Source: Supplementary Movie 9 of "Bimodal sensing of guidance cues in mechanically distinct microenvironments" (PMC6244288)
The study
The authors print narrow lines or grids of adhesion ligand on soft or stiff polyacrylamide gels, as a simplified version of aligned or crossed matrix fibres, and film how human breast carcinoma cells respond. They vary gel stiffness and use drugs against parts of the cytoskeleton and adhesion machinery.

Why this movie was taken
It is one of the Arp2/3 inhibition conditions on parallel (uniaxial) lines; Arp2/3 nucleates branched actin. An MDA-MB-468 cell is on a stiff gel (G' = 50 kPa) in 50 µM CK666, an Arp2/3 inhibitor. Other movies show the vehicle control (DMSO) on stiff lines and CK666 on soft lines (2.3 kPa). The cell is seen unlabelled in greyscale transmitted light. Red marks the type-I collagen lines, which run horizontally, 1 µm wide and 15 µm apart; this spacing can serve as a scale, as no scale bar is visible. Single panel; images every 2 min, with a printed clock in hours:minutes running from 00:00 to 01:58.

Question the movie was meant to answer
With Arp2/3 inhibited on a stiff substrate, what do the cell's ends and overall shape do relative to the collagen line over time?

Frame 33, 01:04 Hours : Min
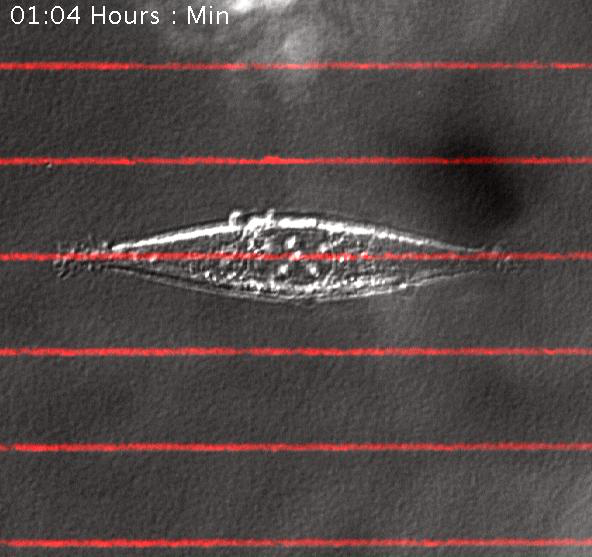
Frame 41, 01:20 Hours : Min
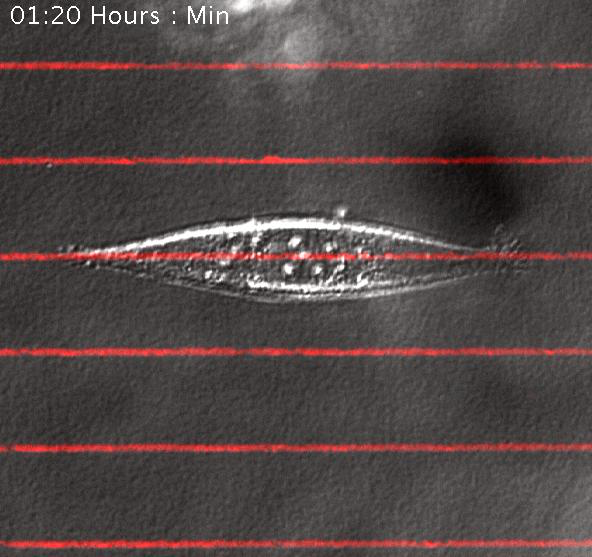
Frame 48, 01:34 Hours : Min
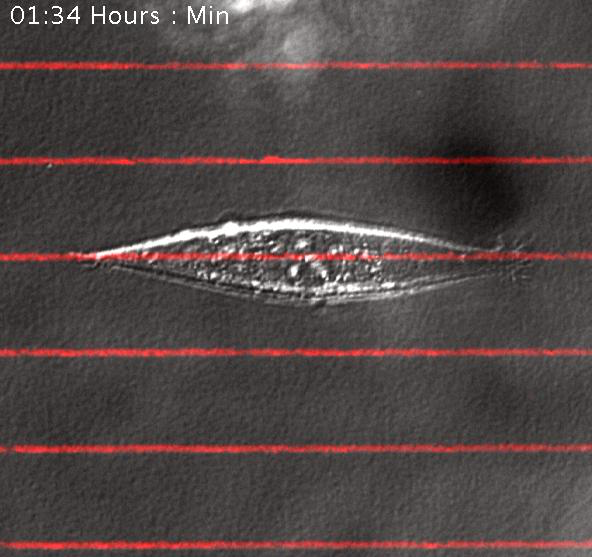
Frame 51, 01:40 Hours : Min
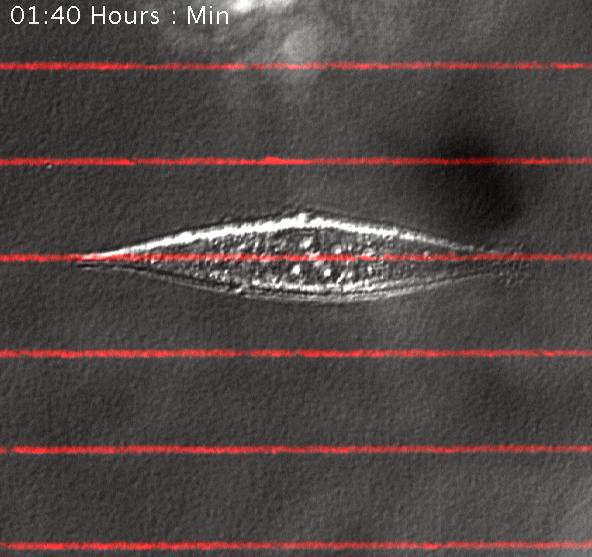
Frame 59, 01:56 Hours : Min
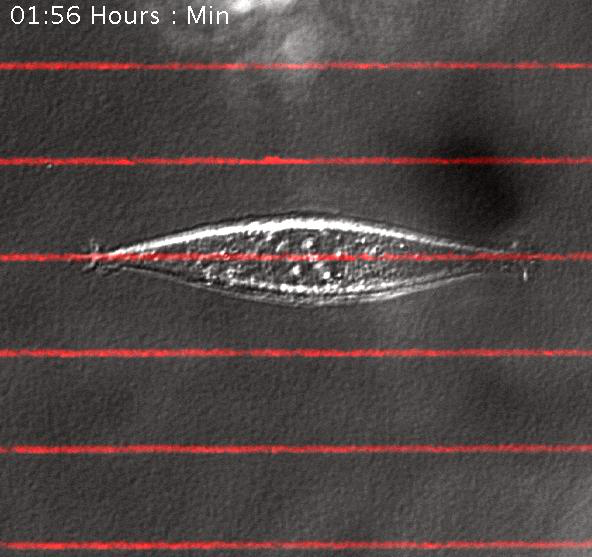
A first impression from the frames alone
The body taper fills and empties a tip while the outermost spikes stay nearly fixed. The smooth taper moves about 4 µm outward by 01:20, withdraws by 01:34, returns by 01:40 and draws back 4-5 µm by 01:56. Over several of these steps the outermost point moves much less. The end therefore has two layers: a distal part probably held by contacts on collagen, and a contractile body that flows in and out behind it. Published work on Arp3-depleted fibroblasts describes cytoplasm advancing along filopodia, but repeated emptying of the same track would be a reversible version. The 01:24-01:34 withdrawal, when spikes also retreated, shows the hold is incomplete.

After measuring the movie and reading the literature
The spike fringe moves more than the body
At the left end of one Arp2/3-inhibited cell the outermost spikes advance and retreat by about 6 micrometres, while the body outline behind them shifts about 2 to 3, so the spikes are not the nearly fixed part as first reported.

What could not be tested comes first. No adhesion, actin, membrane or traction signal is present, so anchoring and cytoplasmic flow remain untested. The DMSO comparison was too noisy to use. Everything below is one end of one cell.

The first reader saw a smooth taper move in and out by 4-5 µm behind nearly fixed spikes. The spikes are not nearly fixed. The outermost point at the left end runs from about 85 px to 48 px by frames 27-33 and back to 82-92 px by frames 48-57, about 6.3 µm. The body outline at fixed heights ranges over 2-3 µm. Printed lines drift under a pixel and no frames repeat. Imposed shifts are recovered well by the upper-edge measure and roughly by the lower one.

One of the reader's four steps survives by its own measure. Between frames 33 and 41 the visible tip of the bright upper ridge goes out 3.3-4.2 µm while the outermost point retreats about 1 µm. It then draws back, but in the next step the fringe retreats 3.5 µm, more than the body. There is no ridge return by 01:40 and only about 1.3 µm of withdrawal by 01:56. Ridge-tip ranges depend on threshold, 2.4-4.8 µm smoothed and 6.0 unsmoothed, so that measure alone does not show a steadier body. At fixed height the upper edge does not advance in frames 26-41, whereas the lower edge advances 1.7 µm. I infer that much of the ridge-tip motion is the outline becoming visible as the fringe clears, but no focus test was made.

The outline partly follows the fringe: r is 0.75-0.85 by some measures, 0.48-0.57 by another, and 0.2-0.4 once slow trends are removed. Rightward drift of the cell may supply much of it.

With CK666 on soft lines fringe and body retract together in 2 of 2 jumps. DMSO cells also carry processes ahead of a smooth taper by eye.

The paper calls this condition steady advancement and shows apparently this cell as a strip stack in Supplementary Fig. 5. Supplementary Figs. 4b, 6 and 7 were not opened. Filopodia as tracks for cytoplasm after Arp3 loss is published (PMC7882613).

The likely reading, about 75%, is ordinary fringe protrusion and retraction ahead of a steadier body. Held spikes with repeated emptying are not supported, and nothing new is established.

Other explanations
1. Spikes anchored on collagen with reversible filling (first reader). For: one ridge-tip out-and-back, frames 33-48. Against: the outermost point ranges 6.3 µm; in frames 41-48 it retreats 3.5 µm, more than the body; no second filling in 1 chance. Anchoring untested. About 7%.
2. Ridge-tip movement is a display or optical effect: the bright outline becomes visible closer to the red line as the fringe clears, or the thin tip changes focus or thickness. For: threshold dependence (84 px at 110, 121 at 190, frame 41), no upper-edge advance at fixed height in frames 26-41 (-0.2 µm). Against: no focus measurement was made; the lower edge does advance 1.7 µm in those frames. About 55% as the source of the reader's impression; compatible with the best explanation.
3. Whole-cell drift along the line. For: interior texture shifts about 20 px (3 µm) right, an approximate cumulative measure, as large as the taper range; the right fringe also extends rightward. Against: it does not reverse. It may supply much of the outline's net motion; about 15% as its sole cause.
4. Delayed following by the lower flank. For: it is furthest out near frames 34-37, against 27-32 for the fringe; upper-edge correlation peaks at lag 2-3 frames, 0.63 against 0.55 at zero. Against: one event, 1 of 2 flanks, roughest tracer. About 25%.

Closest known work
Nearest opened: PMC7882613 (passages). Arp3-depleted fibroblasts protrude long filopodia that serve as tracks for advancing cytoplasm. Same: Arp2/3 loss, spikes lead. Differs: net spreading on fibronectin, no emptying described in the passages read; no held track here. Left as new: nothing established.
PMC4167701 (opened, a check, passages): lamellipodium advances along filopodia to shaft adhesions, with protrusion-retraction cycles. Differs: Arp2/3-competent cells, labelled adhesions.
PMC6244288 (source, opened): same condition and apparently same cell.
PMC6689027 (not opened, found): myosin IIA and formin dependent filopodia adhesion, a lead only.

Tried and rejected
Single-threshold ridge tip: not used as the main measure because it depends on threshold, but its contrary results are reported. First lower-edge tracer failed; its replacement still fails at isolated frames (1, 58-59, +25 px synthetic). DMSO tip/body segmentation failed twice and was too noisy on the third try (tip and body detrended s.d. about equal, 0.9-2.5 and 1.2-3.0 µm, so it gives no support for a steadier body in DMSO). Right end checked: slow outward advance without a matching reversal. Not done: focus measurement at the tip, Movie 1.

